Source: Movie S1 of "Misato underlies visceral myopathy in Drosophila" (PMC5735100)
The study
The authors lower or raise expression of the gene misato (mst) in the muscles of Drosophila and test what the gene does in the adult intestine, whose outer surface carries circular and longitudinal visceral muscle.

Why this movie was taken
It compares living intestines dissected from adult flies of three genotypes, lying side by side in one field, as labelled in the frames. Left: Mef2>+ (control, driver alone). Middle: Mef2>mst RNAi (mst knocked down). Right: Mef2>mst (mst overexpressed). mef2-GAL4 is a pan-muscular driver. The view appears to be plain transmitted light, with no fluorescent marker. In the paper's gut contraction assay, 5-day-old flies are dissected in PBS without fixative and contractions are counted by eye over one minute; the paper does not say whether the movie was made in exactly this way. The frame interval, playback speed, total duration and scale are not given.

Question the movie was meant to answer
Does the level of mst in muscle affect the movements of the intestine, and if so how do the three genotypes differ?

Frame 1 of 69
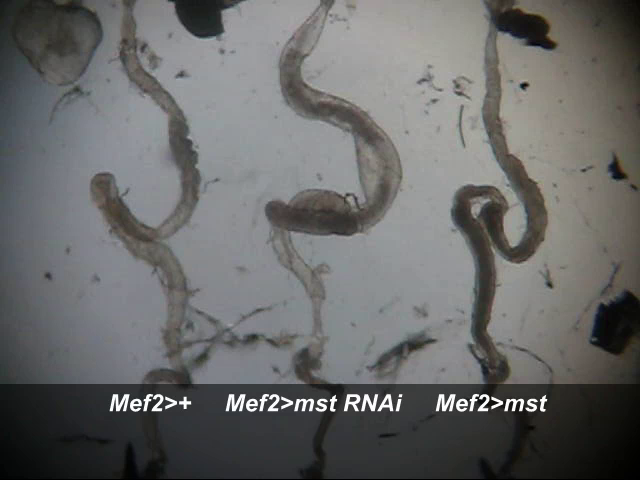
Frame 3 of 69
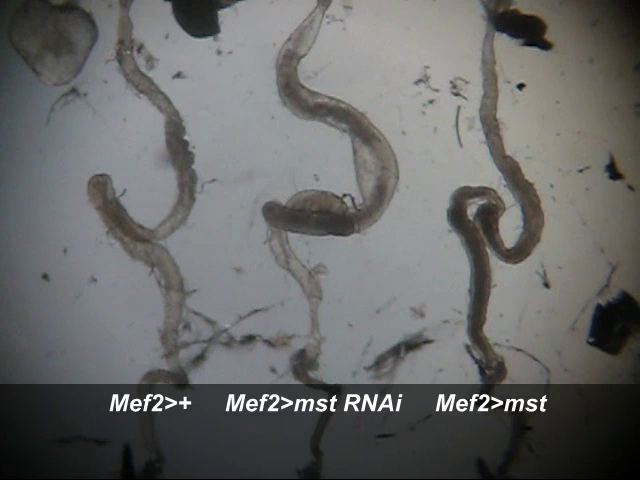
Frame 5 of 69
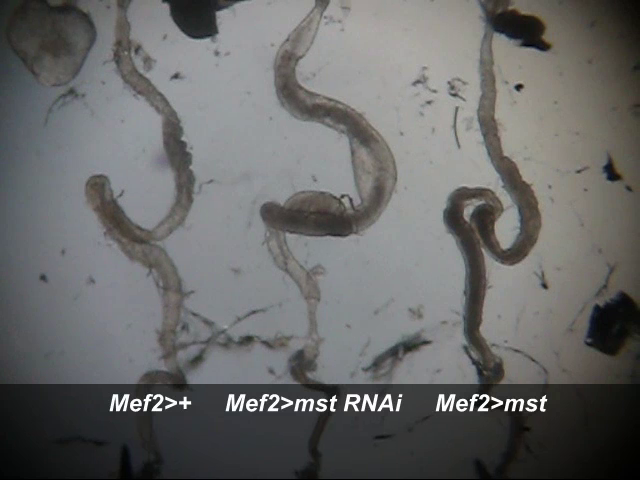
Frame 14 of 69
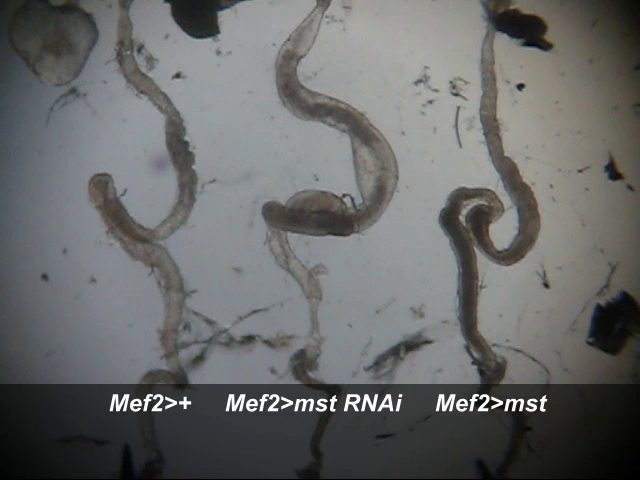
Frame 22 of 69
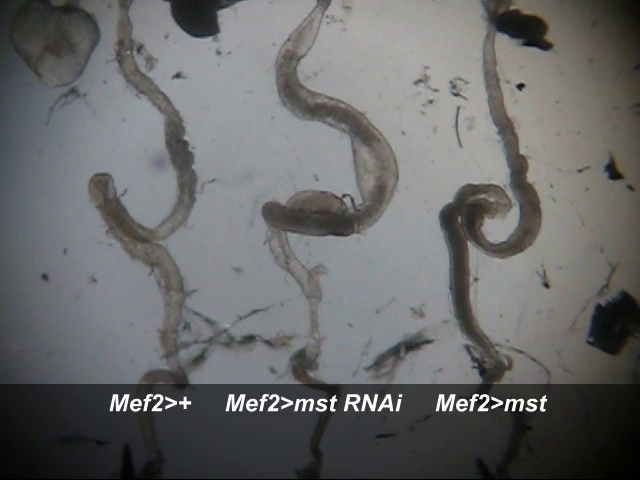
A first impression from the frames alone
The bulge is one-sided, with a nearly straight translucent edge across the bend, suggesting layers may have separated. Seen: dark material follows the outer curve while a thin translucent sheet crosses the inner curve almost like a bowstring. A second one-sided translucent bulge lies above the dark lower segment. Simple loss of circular tone would be expected to widen the tube more evenly. Inference: muscle or outer wall may have detached from the epithelium, with tense longitudinal fibres cutting the corner of the bend. A content column pushed to one side, fluid, or dissection damage could look alike.

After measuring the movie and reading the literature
Lopsided gut bulge: probably off-centre food and loops
In the one muscle-depleted fly gut filmed, the pale one-sided bulges are real, but they look more like a widened gut with its dark food lying to one side, and probably a second gut loop behind the first, than muscle peeling off the gut lining, which this movie cannot test directly.

The test that would settle this, stained cross-sections of muscle and epithelium in many guts, cannot be run on this movie. What follows concerns one mst RNAi gut.

The fly intestine is an epithelial tube wrapped in thin circular and longitudinal muscle. In the muscle-depleted gut the first reader saw a pale sheet crossing a bend like a bowstring and a second pale bulge beside a dark segment, and suggested that muscle had come away from epithelium.

The shape is real. It lasts all 69 frames. The inner edge departs from a straight line by 0.40 px rms over 54 rows while the outer wall has a 46 px radius; neither moves measurably. The bend is about 44 px wide against 30-33 px in the limb above. The contents are only slightly off-centre by density, 0.01-0.07 of the width.

The separation reading is not supported, though not excluded. Had muscle lifted off, one would expect a second sharp outline along the dark material and a faint outer film. Instead the chord is as dark and nearly as sharp as the outer wall, and the dark material's boundary is softer than both on 12 of 12 rays. The positive control is imperfect: loop-over-loop edges are usually sharper (8 of 11 above every boundary value), but 3 of 11 fall in the boundary's range, including 1 of 3 in the overexpression gut. A blurred inner wall could therefore be missed. I infer a widened tube with clear fluid on the inside of the bend and opaque food displaced outward.

The second bulge is probably another loop. Density gives mixed evidence: bulge 0.51 plus incoming tube 0.63 is near the dark segment's 0.98, and one crossing in the overexpression gut rose to 1.32; but a second spot there did not rise (0.66), a single limb reads 1.05, and the segment's own tip (0.73) plus the bulge overshoots. The case rests more on outline.

In the paper, at least 3 of 13 Mef2>mst RNAi bright-field panels show similar pale arcs or rims, scored by eye. Phalloidin images show straight inner edges in RNAi and RNAi+p35 guts and, more briefly, in control. Fig 4C shows one thin phalloidin line in RNAi, without an epithelial marker. The text reports dilation and muscle weakening; passages read mention neither detachment nor asymmetry. Supplements were unavailable.

True detachment in adult midgut is known from Diedel loss. What is left as new is one straight inner edge in one gut, cause untested. The finding is mostly the paper's own dilation seen with off-centre contents.

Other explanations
(a) Muscle or outer wall separated from epithelium: about 0.1. For: translucent zone, straight edge; not excluded because no layer is marked. Against: no clear second wall-like edge at the dark material; chord as dense as the outer wall, although mst-depleted muscle is very thin in Fig 4C. (b) Food held in a peritrophic sleeve with fluid outside it: about 0.3, a version of the best explanation; not resolvable. (c) Inner curve tethered by trachea or Malpighian tubule, or pulled straight in dissection: about 0.3 as a contributor; fine strands near the upper corner, a hooked strand near the lower; no pull seen. (d) Surviving longitudinal muscle shortening the inner curve of an attached wall: about 0.12; untested. (e) For the second bulge, a pale side-bulge of the same tube beside denser food: about 0.3; the mixed density counts leave it open. (f) Codec, focus or drift artefact: under 0.02.

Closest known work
Nearest: PMC5735100 (source, opened): same genotype and organ, dilation with muscle degeneration. Left as new: only the straight inner edge and off-centre contents in one gut, not described in the passages read. PMC9116668 (opened by keyword passages): Diedel loss detaches enterocytes from the basement membrane and disturbs visceral muscle attachment in adult midgut, measured in phalloidin/DAPI cross-sections; real detachment from failed integrin-matrix binding, and the kind of test missing here. PMC7252342 (opened by keyword passages): says Nidogen mutants have disrupted matrix of larval visceral muscle; no bowstring shape in the passages read. PMC7455133 (search result only, not opened): human ACTG2 visceral myopathy; general parallel.

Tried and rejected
Wall-like edge at the dark material: none clear, but ranges overlap. Chord sliding relative to the outer wall: none, weak because the whole gut is nearly still. Density addition as proof of overlap: mixed, no longer used as strong evidence. Density centroid as asymmetry score: too small to be useful. Genotype frequency: cannot be tested with one gut each.

